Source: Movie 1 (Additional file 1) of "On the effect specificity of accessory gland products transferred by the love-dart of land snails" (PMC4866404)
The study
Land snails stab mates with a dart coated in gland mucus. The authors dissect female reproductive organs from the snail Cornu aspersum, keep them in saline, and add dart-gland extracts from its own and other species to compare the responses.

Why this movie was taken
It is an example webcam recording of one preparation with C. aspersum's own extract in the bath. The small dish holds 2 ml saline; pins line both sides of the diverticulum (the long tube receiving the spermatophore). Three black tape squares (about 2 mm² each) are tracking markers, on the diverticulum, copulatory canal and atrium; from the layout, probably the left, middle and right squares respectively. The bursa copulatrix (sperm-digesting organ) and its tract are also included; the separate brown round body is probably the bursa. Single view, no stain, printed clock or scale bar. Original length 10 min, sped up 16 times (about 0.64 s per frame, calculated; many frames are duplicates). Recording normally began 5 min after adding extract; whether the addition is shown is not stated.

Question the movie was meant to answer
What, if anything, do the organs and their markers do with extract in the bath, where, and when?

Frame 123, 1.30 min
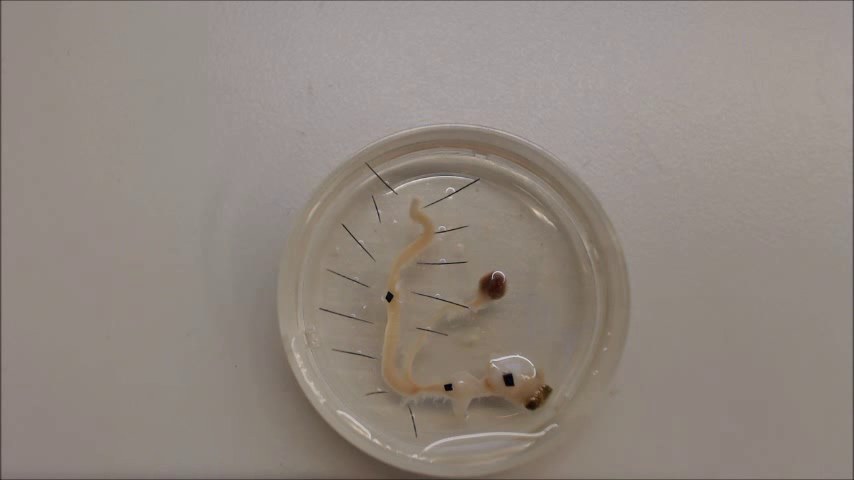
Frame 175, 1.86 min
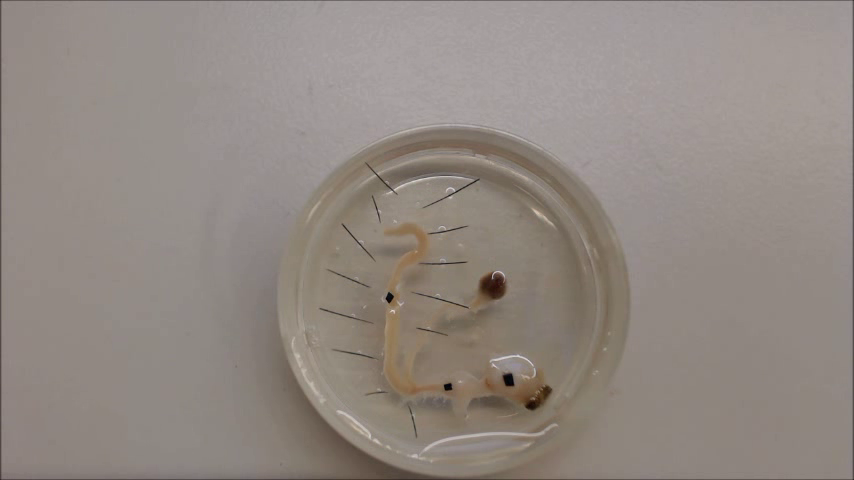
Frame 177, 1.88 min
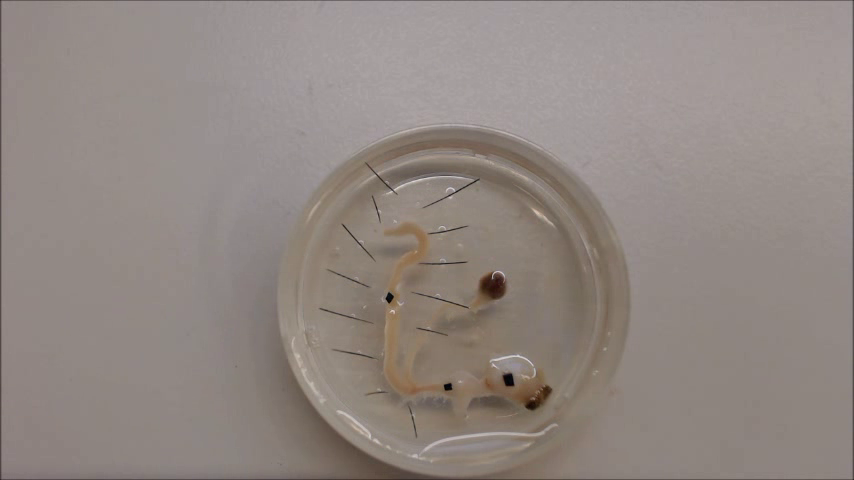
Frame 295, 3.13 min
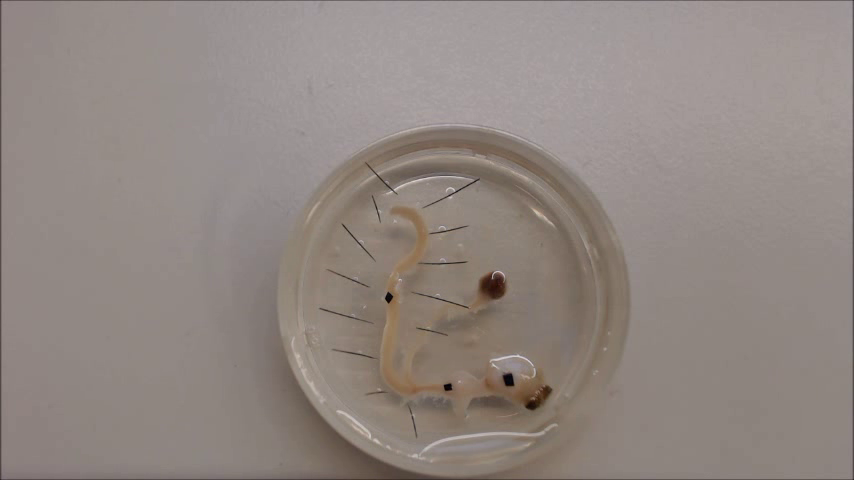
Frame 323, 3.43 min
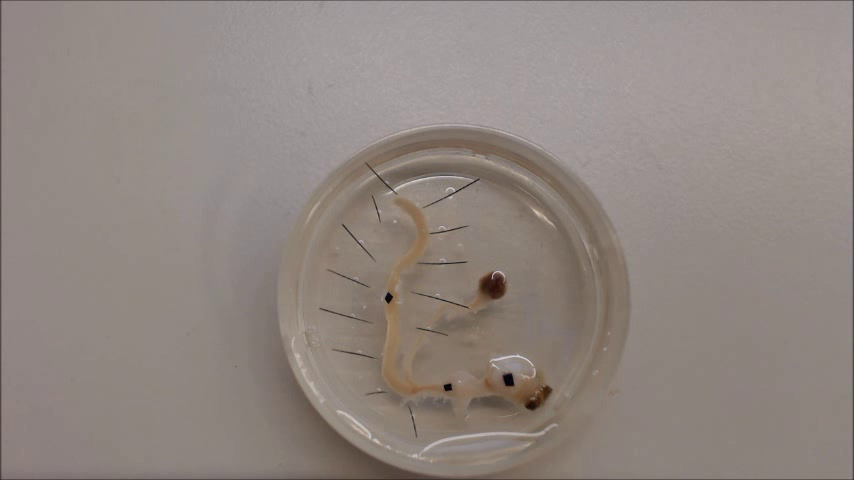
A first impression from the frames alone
All four tip hooks curl the same way, away from the bursa, although the tip began bent the other way. Seen: the tip leans slightly toward the bursa side at the start, but in each round it turns away from the bursa, with the outer crest facing the bursa (compare 1.86, 4.00, 6.28 and 9.14 min). The opposite curve forms nearer the square. Inference: the longitudinal muscle may be stronger, or activated first, on one side of the wall, or a strip of connective tissue may make one side stiffer. A fixed bending side would turn overall shortening into hooks and could explain why bending is seen more than squeezing. The notes describe each hook but not this constancy. Pins, a twist set during mounting, or surface contact could also fix the side.

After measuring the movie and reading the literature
Snail sperm-tube tip keeps curling to one side
In one dissected snail preparation the free end of the sperm-package tube stayed curled away from the sperm-digesting sac for about eight minutes, but the bend never fully straightened between rounds and the only other preparation filmed bent the other way, so a built-in bending side is not shown.

The test against a built-in bending side comes first. Only one other preparation was filmed, and its tip bends toward the bursa, opposite to this one, in the same layout. The tests that would settle the matter, rolling the tube, more preparations, and histology, cannot be run here.

The diverticulum of this snail is a blind tube that receives the mate's spermatophore. Its free end lies loose beyond a tape marker, between pins. The first reader saw four hooks all curling away from the bursa although the tip began bent the other way, and proposed a stronger or stiffer wall on one side.

I traced the centreline in every kept frame. The direction is real in this preparation. The last 50 pixels turned toward the bursa by a median of 19 degrees in the first half minute, then away from it in every usable frame from 1.4 to 9.3 minutes. A closed loop that tracing cannot follow has the same sense by eye. Two contrary values at a loose threshold proved to be tracing errors. In the last half minute the tube becomes a zigzag that includes one bursa-ward bend.

The count of four is weaker. The bend never straightens; the smallest turn is 32 degrees. I could pick out three fresh bends, at 1.0, 3.9 and 6.0 minutes, all of one sign. Only the first began from the opposite bend; the others started on a tube already curved that way. They are not independent choices of side.

My preferred account is mechanical: a flexible tube bows among pins near the water surface and re-bends where it is already bent. The sharpest bend lies 8-16 pixels from the nearest right-hand pin tip until 6.5 minutes, but about 25 pixels away after 7.8 minutes with the sign unchanged, so pins alone do not explain it. A push from the copulatory canal is possible for the first and third bends, when the middle marker moves, but not obviously for the second. Cause is inferred throughout, and no recording without extract was available. A one-sided wall is not excluded, because a loose tube can roll on its axis.

The paper reports contractions, waves, passive displacement and shortening; none of its five figures shows direction. The follow-up paper measures length only in the passages I read. What remains new is the constant side of one bend in one recording, an unreported detail of a known response.

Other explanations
(1) Built-in one-sided muscle or stiff strip (first reader): about 15%. For: 3 of 3 fresh bends share a sign, the first against the starting lean. Against: Movie 2 bends the other way; bursa-ward bend along the tube at the end of Movie 1; only one of the three started unbiased. Not excluded, because the roll of each tube about its axis is unknown. Needed tests, none possible here: rolling the tube half a turn, more preparations, wall histology.
(2) Surface contact or lifting sets the side: about 15%. For: glints and shadows, large at the tight loop. Against: the first bend grows at 0.7-1.0 min with no obvious glint on it.
(3) Push from the copulatory canal: about 10%. For: the middle marker moves about 9 px between 0.4 and 0.8 min, overlapping the onset of the first bend, and about 6 px again at 5.2-6.0 min, near the third. Against: it is still at 3.9 min, the second onset, and the left marker, between it and the bends, moves less than 1 px up to 3 min.
Image artefact: rejected; the shape changes smoothly over hundreds of frames.

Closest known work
PMC4866404 (source, opened): same movie; contractions, waves and shortening; nothing on bend side. PMC5358325 (Lodi and Koene 2017, parts opened) is the nearest other paper: same preparation, cites Movie 1 to visualise the effects, measures length, calls the organ very flexible; no bend side in the passages read. Koene and Chase 1998 is the original assay, cited by both; not found and not read, so prior description of curling there cannot be ruled out. Searches on wall muscle and curling of isolated tubes gave nothing closer; none of those papers were opened. Left as new: only the constant side of the bend in this one recording.

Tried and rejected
First tracing run gave no output, presumably a timeout (filter timing); repeated with a faster background. Tracing fails at the closed loop and final fold, so those were read by eye. Movie 2 tracing followed dish glare before about frame 80 and was discarded there; from frame 80 its turn is -11 to -61 deg, and row positions show the upper tube moving from x 32 to 55-59, toward the bursa. A first crest measure (rightmost point) picked the tip itself early on and was replaced by the point of sharpest bend. First marker tracking used wrong windows and returned nothing; repeated in a check, with the left marker missed in 20 frames. Pins as sole cause: rejected after 7.8 min. My earlier statement that the middle marker moved only before the first bend was wrong: the two overlap. Consistent travel of bends away from the tip: not claimed.

